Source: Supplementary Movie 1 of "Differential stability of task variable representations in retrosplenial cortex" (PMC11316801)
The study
The authors image the same neurons in mouse retrosplenial cortex over five consecutive days while head-fixed, trained mice turn a joystick left or right in one of two virtual T-mazes for water, and ask how activity related to the task compares between days.

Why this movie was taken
It illustrates the task and recordings. One mouse is shown in several sessions: day 1 upper left, day 3 upper right, day 4 lower left, day 5 lower right. Each panel has trial labels, a two-photon calcium image (green) and a camera view of the rig with its screens. Excitatory cortical neurons express GCaMP6s (Emx1-Cre triple transgenic), brighter when calcium rises. Context 1 has horizontal yellow dashes on black walls; context 2 has oblique blue stripes on white. Between trials the screen is uniform blue (correct) or black (incorrect). Imaging was at 10 Hz, field 425 × 425 µm in the methods; no scale bar or clock is visible in the frames supplied, and playback speed is not stated. Panels need not all end together.

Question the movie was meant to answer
What do the behaviour and the calcium activity of the same imaged field look like during trials on different days?

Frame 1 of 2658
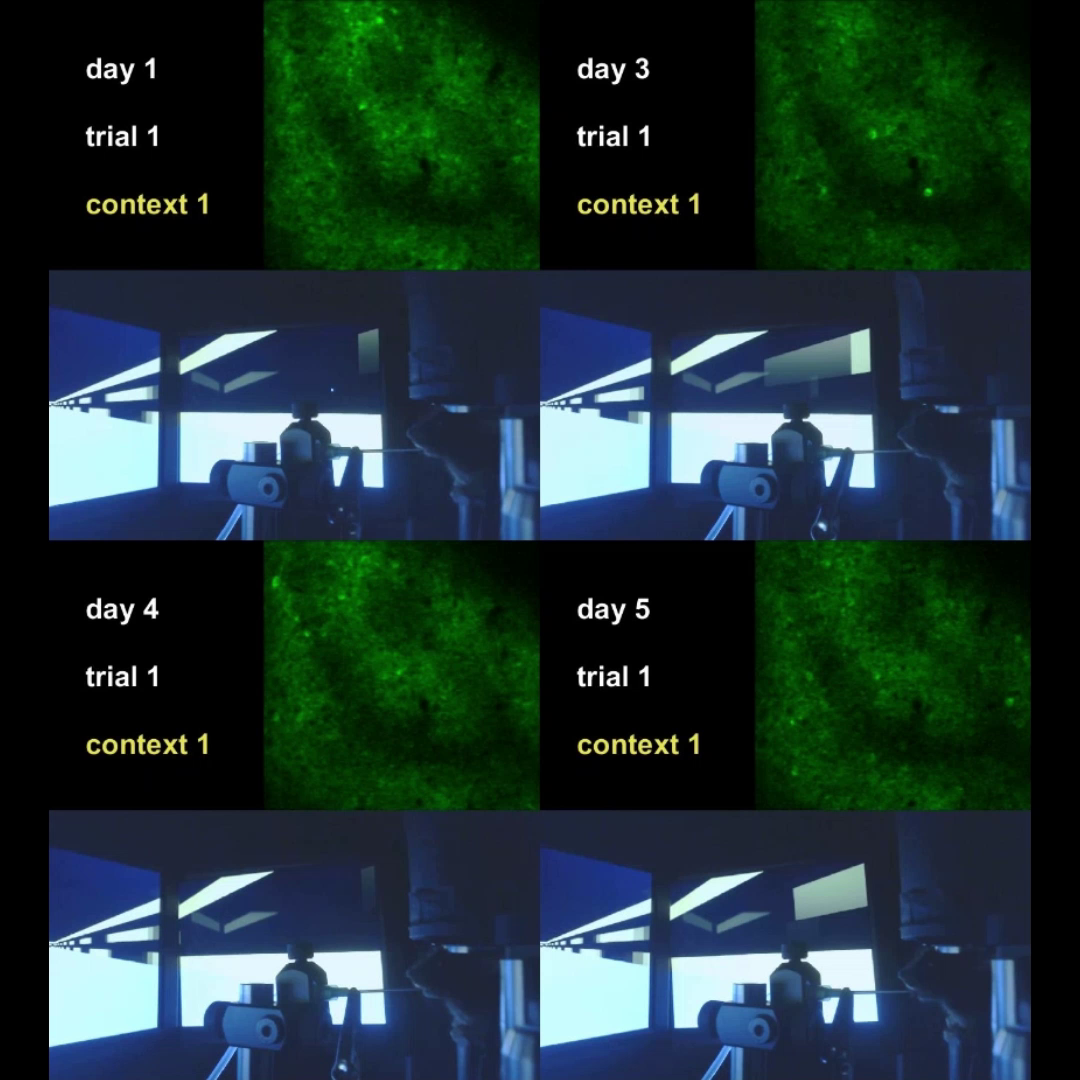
Excitatory neurons of the mouse retrosplenial cortex are being watched as a trained animal navigates by sight. This area receives visual, hippocampal, thalamic and motor-related input, and other work links it to combining landmarks, context and choice. Here the head-fixed mouse must use the wall pattern to tell which T-maze it is in and turn the joystick left or right for water. When a neuron fires, calcium enters through voltage-gated channels and GCaMP6s brightens; the sensor decays over roughly a second or more, so each image reports recent spiking rather than single spikes. The experiment asks whether the same cells carry the same task signals from day to day.

All four sessions are at trial 1 in context 1, with the dashed corridor on the screens, so the mouse is already receiving the maze cue and no outcome screen has appeared. Activity is sparse: a few cell bodies stand out from a dim haze of neuropil and resting cells. The same dark gap, probably a blood vessel, and broad shadows recur in every field, supporting a return to the same tissue. On day 3 a bright cell sits beside that gap without an equally bright counterpart on other days, but one instant cannot separate a changed response from different firing moments.

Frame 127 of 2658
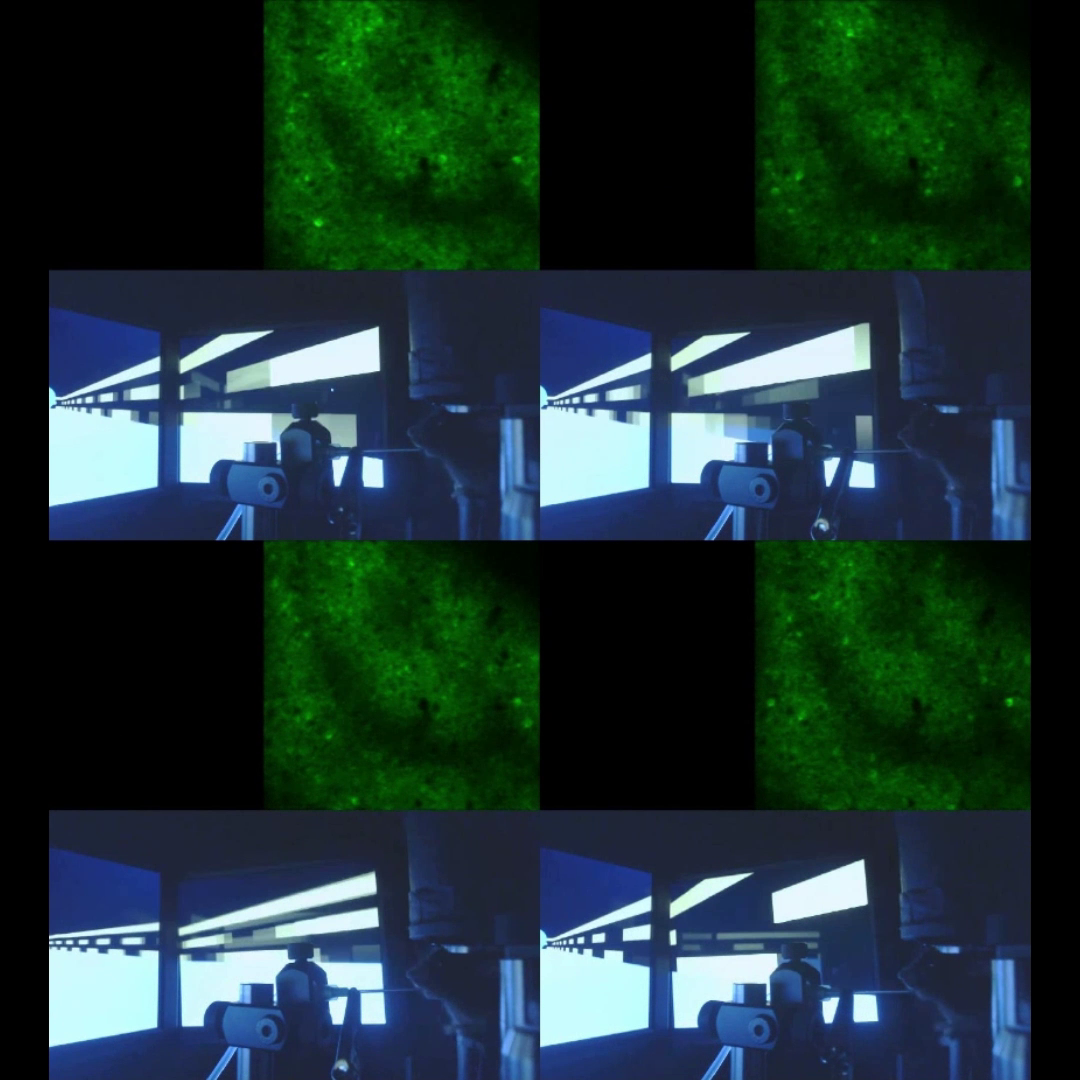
The mouse reaches the junction and makes its first choice. On days 1, 3 and 5 the view has already swung into a goal arm, where a sphere, probably a goal landmark, comes into sight, and day 4 is just turning. On day 1 the silhouetted paw rests on the joystick while the corridor flows past at a steady rate, then moves as the view turns. Forward travel therefore looks automatic, and the choice is the main movement. No outcome is shown yet.

Different retrosplenial neurons become active along the way. On day 4 two cells near the upper border brighten early and fade by the corridor's end, while a cell at the border nearest the vessel-like gap emerges later. On day 1 a cell far from the gap lights up as the view turns. Staggered rises like these would fit neurons tuned to position or task phase, as reported in retrosplenial cortex of walking mice (PMC5557927), but spontaneous firing in a single run could look the same.

A cell at matching distance from the gap is bright on days 1, 4 and 5 and more weakly on day 3, probably the same neuron. On day 5 it brightens almost at trial start, so matching location does not yet mean matching tuning. The day 3 cell beside the gap has dimmed, consistent with a transient burst of firing.

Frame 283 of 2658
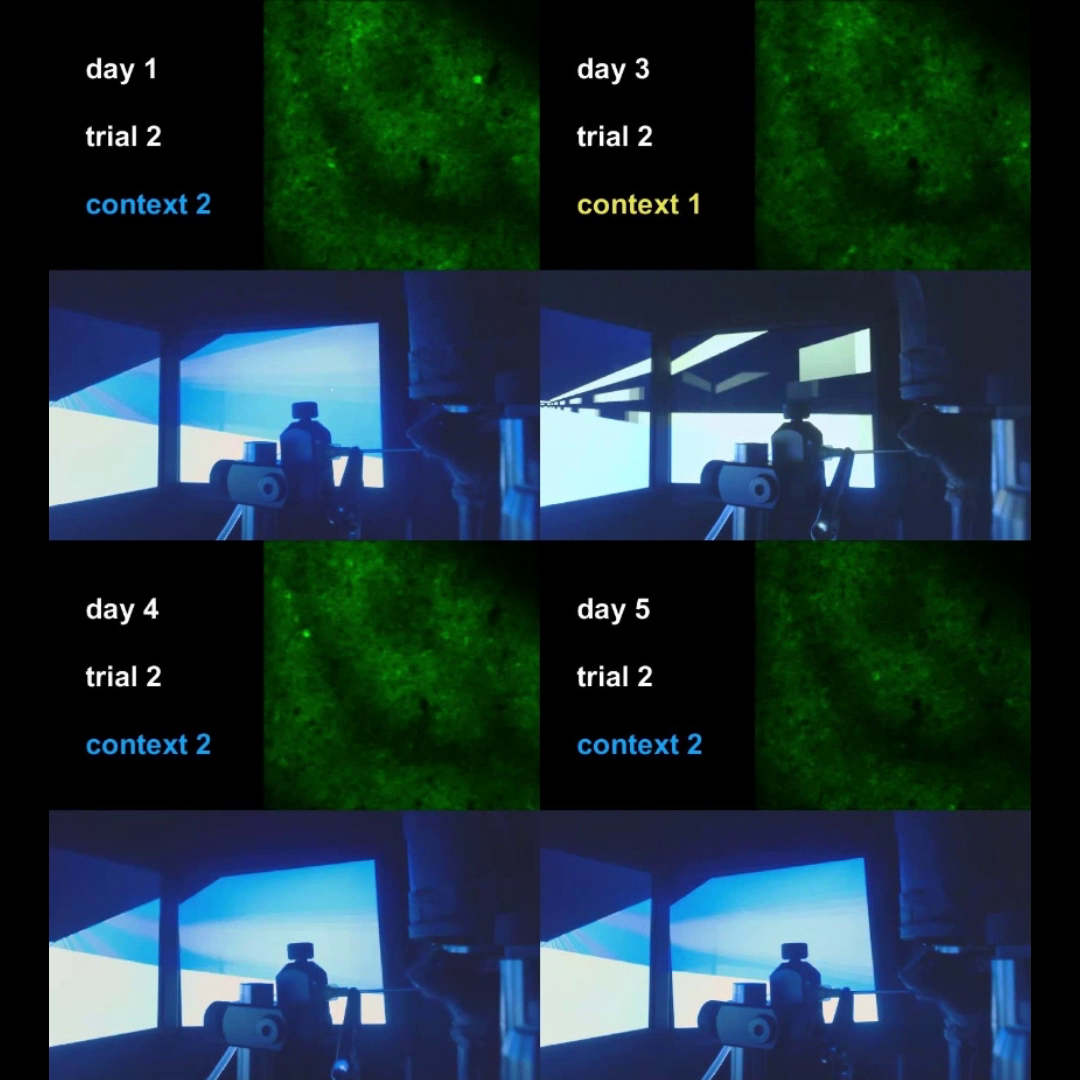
In all four sessions the mouse solves its first context 1 trial. The screens turn to the correct-choice signal, with day 4 reaching it last, so the earlier activity belonged to successful trials. Water delivery and licking cannot be made out.

The outcome has its own active cells. On day 1 the neuron that lit up at the turn, far from the vessel-like gap, stays bright into the outcome and then fades. On day 5 a cell near the bottom border brightens late in the goal arm and is still lit as the screen changes. On day 3 a mid-field cell rises around outcome onset, and on day 4 cells appear only late, just before the changeover. The gap-side border cell, bright in the corridor, is no longer prominent.

The mouse then starts trial 2, meeting the striped context 2 walls on days 1, 4 and 5 but the dashed context 1 walls again on day 3. A day 1 cell that was dark at the end of the outcome flares as context 2 begins, while a day 4 cell that now stands out was already rising before the maze appeared. So the new maze cannot explain both; trial start, anticipation or spontaneous firing remain open. The overall dimming at changeover is an editing fade, not network silence, since the camera view darkens with it.

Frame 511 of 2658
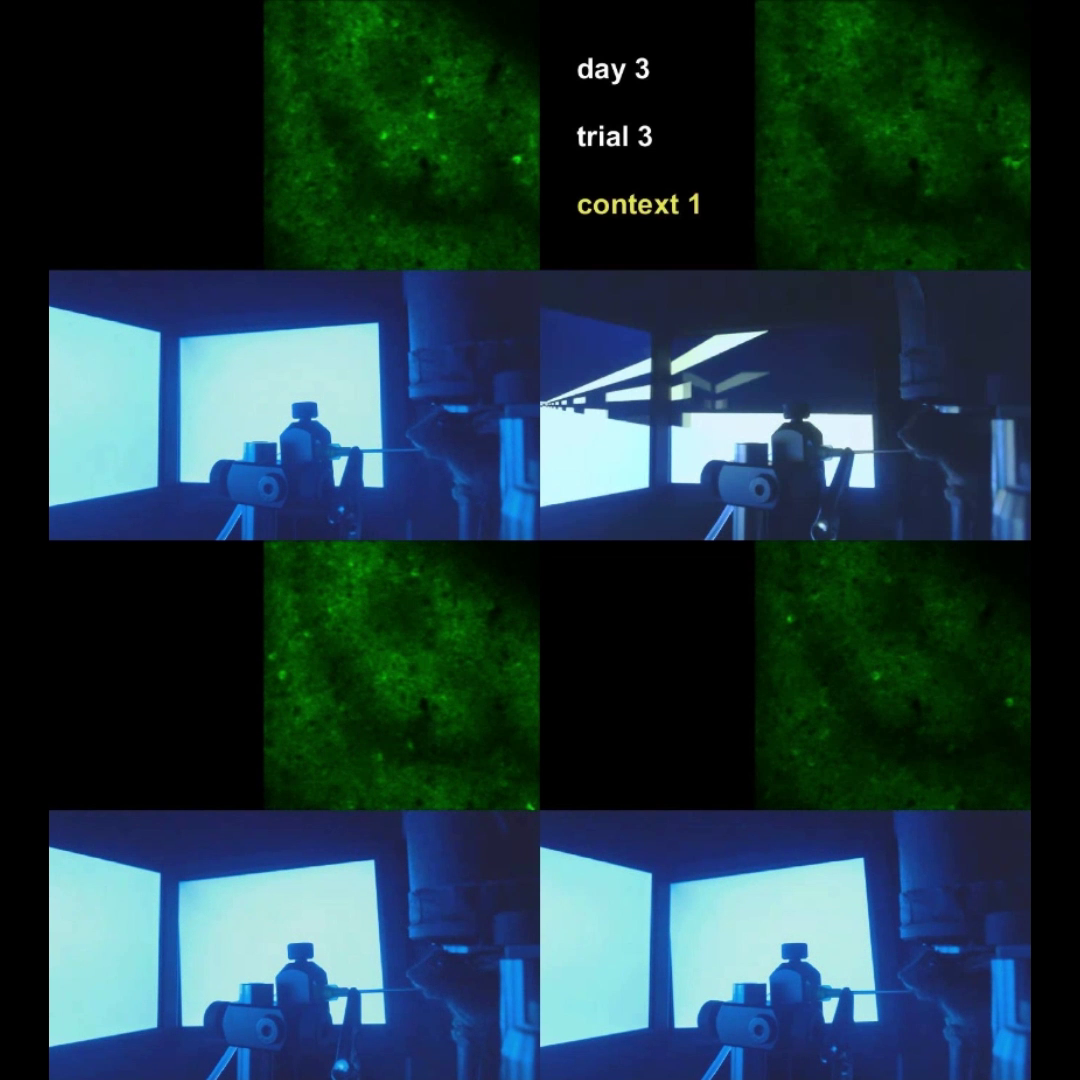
The mouse completes a second correct trial in all four sessions, with day 4 again last to reach the correct-outcome screen; it solves context 2 on days 1, 4 and 5 and context 1 on day 3, where it then begins a third context 1 trial. The goal sphere swings in from opposite sides in the two mazes, most clearly on day 4, so the wall pattern calls for opposite turns and context is tied to choice. On day 1 the mouse overshoots its first context 2 turn, facing a wall for some 20 frames before settling on the arm.

On day 5, retrosplenial neurons take turns. A mid-field cell glows at trial start, a neighbour brightens in the corridor, and a cell near the field edge away from the vessel-like gap peaks around the turn and fades during the outcome. The first cell then brightens again under the outcome screen, which fits an outcome or between-trial signal. On day 1 the cell at the matching position flares at the turn and stays lit through the outcome, so it may respond to turning or goal approach as well.

The gap-side neuron also reappears late in the outcome on days 1 and 5, so the corridor is not its only active period.

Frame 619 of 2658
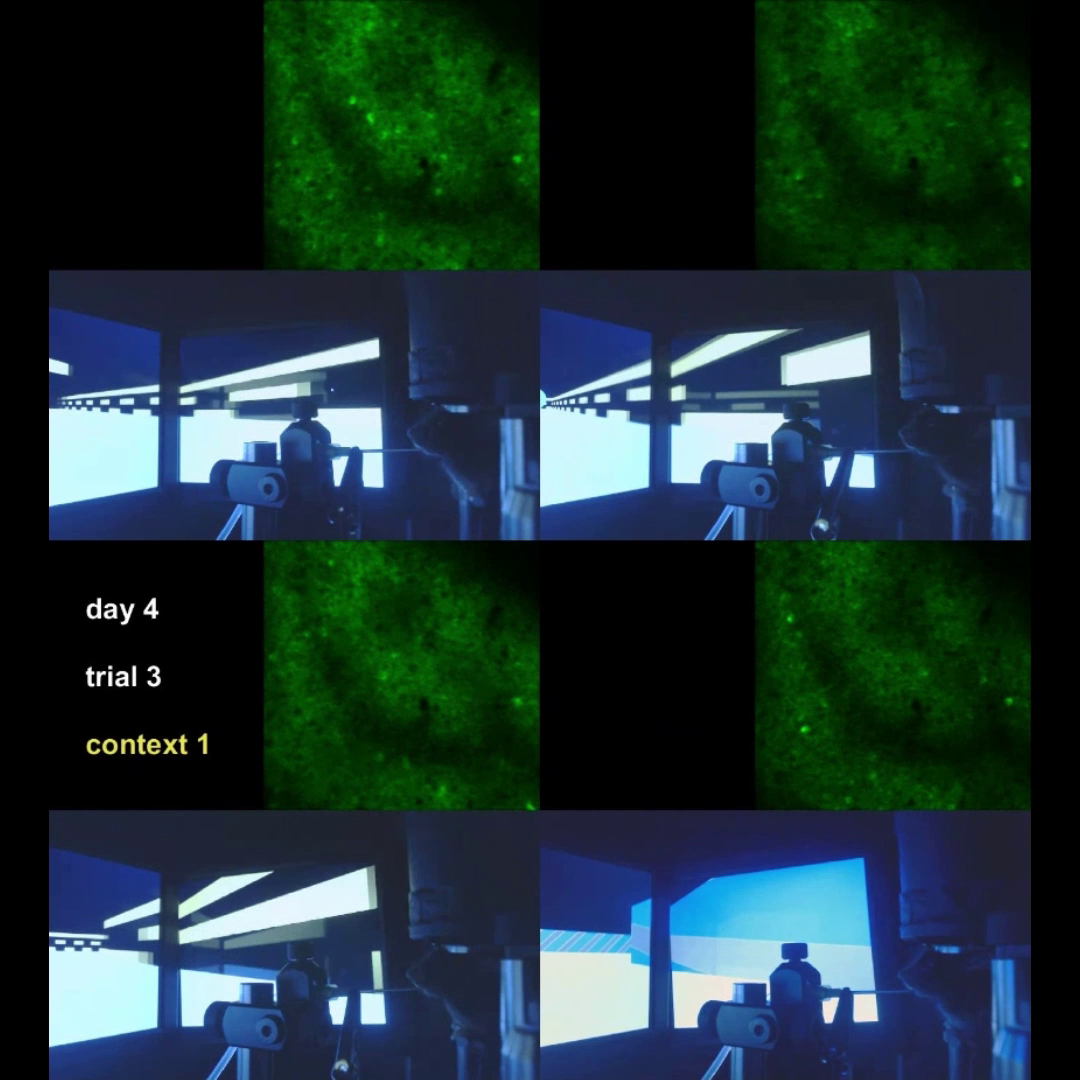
The mouse is in its third trial in all four sessions, with context 1 on days 1, 3 and 4 and context 2 on day 5; day 3 has just turned into its arm, and no outcome screen has appeared yet. On day 4 the retrosplenial neurons repeat only the general form of their first run. A cell near the top border is again bright around trial start and fades, then the cell at the border nearest the vessel-like gap emerges. But the top-border cell sits some distance from the ones that opened trial 1, which stay dark or faint, so a different neuron fills that phase. It was already bright as the outcome screen dimmed, so it is not a pure trial-start response.

A day 4 mid-field cell, apparently matching the day 5 outcome cell, also peaks early in the run and fades. The day 5 cell is dim in its new run too, though the calcium image changes abruptly at that changeover, so some time was probably cut and its fading cannot be timed.

The gap-side cell brightens in this run on all four days, early and already fading on day 3, despite day 5's different maze. Its activity therefore does not depend on context alone.

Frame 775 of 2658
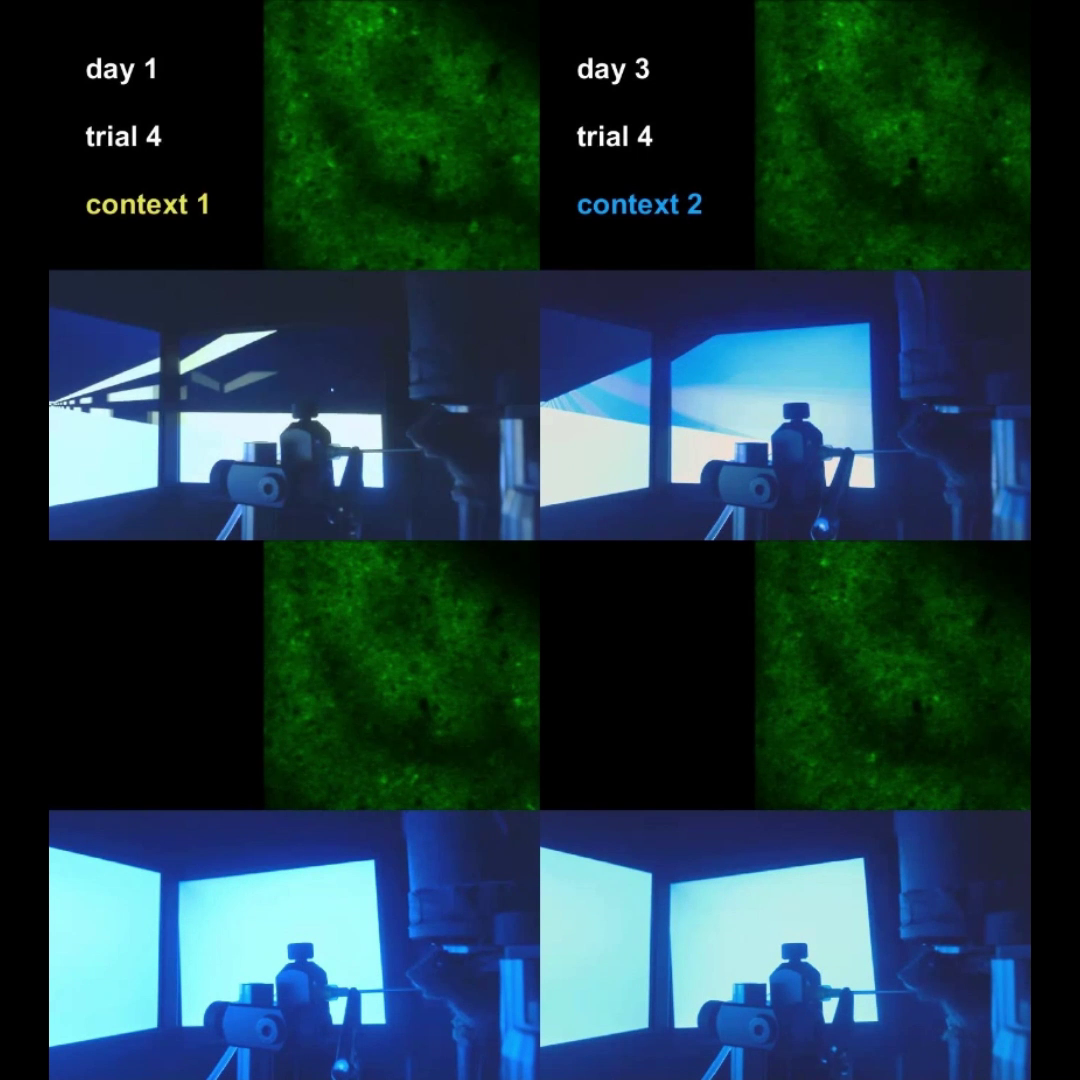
The mouse earns its third correct outcome in all four sessions. On day 5 it first waits at the end wall for about 70 frames with a nearly fixed view and a resting paw, then the paw moves and the view turns. The gap-side neuron stays lit through most of that wait and fades around the turn. Since the corridor is not flowing and the visible paw is still, visual flow and joystick movement are poor explanations; position, waiting or choice preparation fit better. By early outcome it is dim on every day.

The outcome again has its own cells. On day 1 mid-field cells that were bright at the junction fade, but others light up well after the screen changes. The mid-field cell that was active at the previous outcome brightens again, as its day 5 counterpart did in trial 2, so a delayed outcome signal gains some support. On day 4 a top-border cell brightens in the goal arm, at a different position from the earlier trial-start cells, and cells toward the edge far from the gap brighten briefly after the outcome appears. These could reflect reward, licking or waiting.

Day 5 has only just reached its outcome, too early to test its mid-field cell. Day 1 now starts context 1 again, while day 3 meets context 2 for the first time in the trials shown.

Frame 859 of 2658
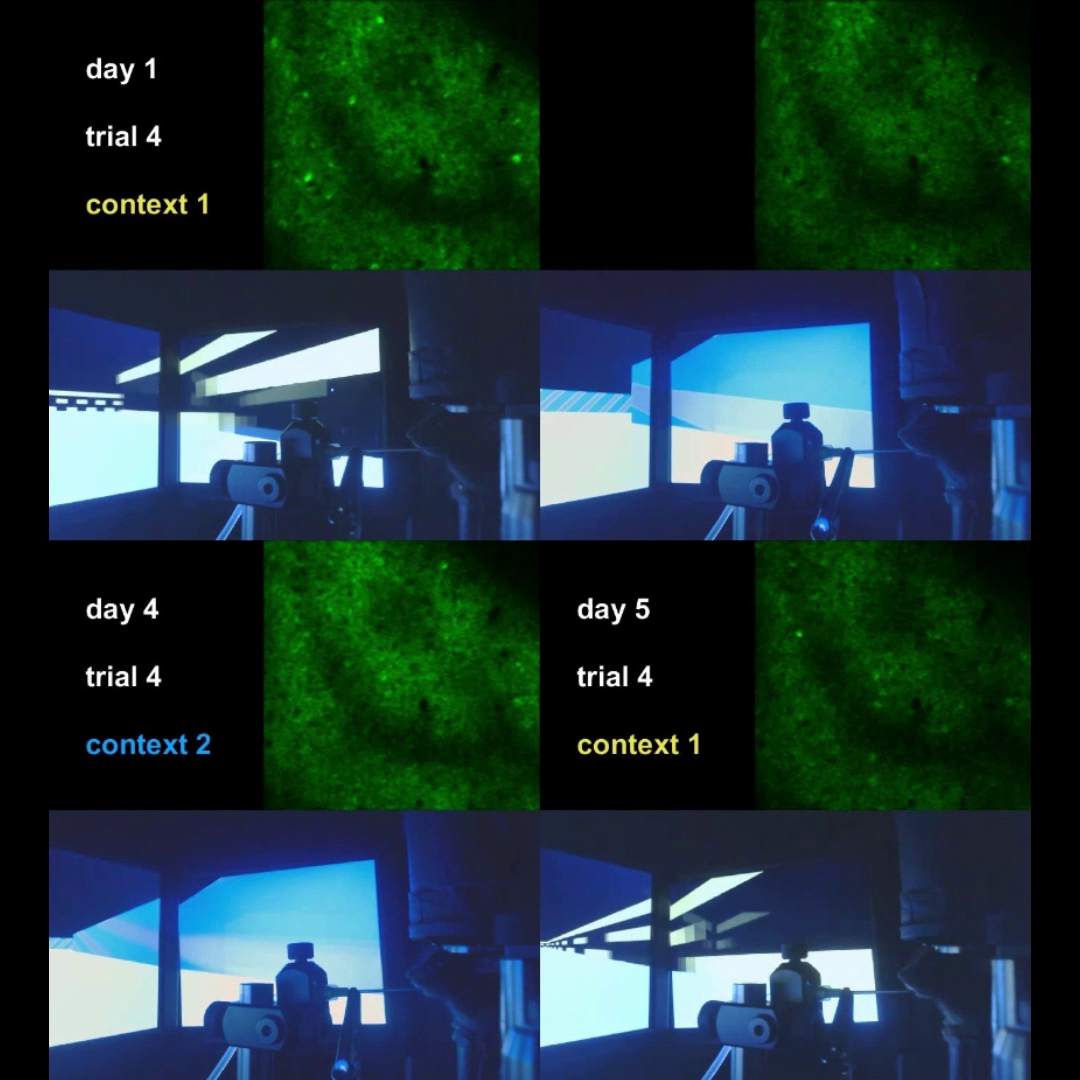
The mouse is partway through trial 4 in every session, and the gap-side neuron is active again. On day 1 (context 1) it brightens from mid-corridor and is fading as the end wall is reached. On day 3 (context 2) it rises at the matching position and peaks at a similar stage. On day 4, also in context 2, it is bright as the run begins and has largely faded while the mouse is still in the corridor. If this is one cell, activity in both mazes argues further against a purely context-driven response. Its timing still shifts between runs although the corridor passes at the same rate in all of them, so neither distance travelled nor visual flow alone sets when it fires; attention, posture or internal state may contribute.

On day 1 several scattered neurons join in late in the run, perhaps reflecting the approaching turn.

On day 5 no mid-field cell stands out clearly during the correct-outcome screen, weakening the idea of a reliable reward response there. A cell farther toward the edge away from the gap is bright once context 1 starts. The calcium image jumps at this changeover, so the cell may have begun firing before the new maze appeared.

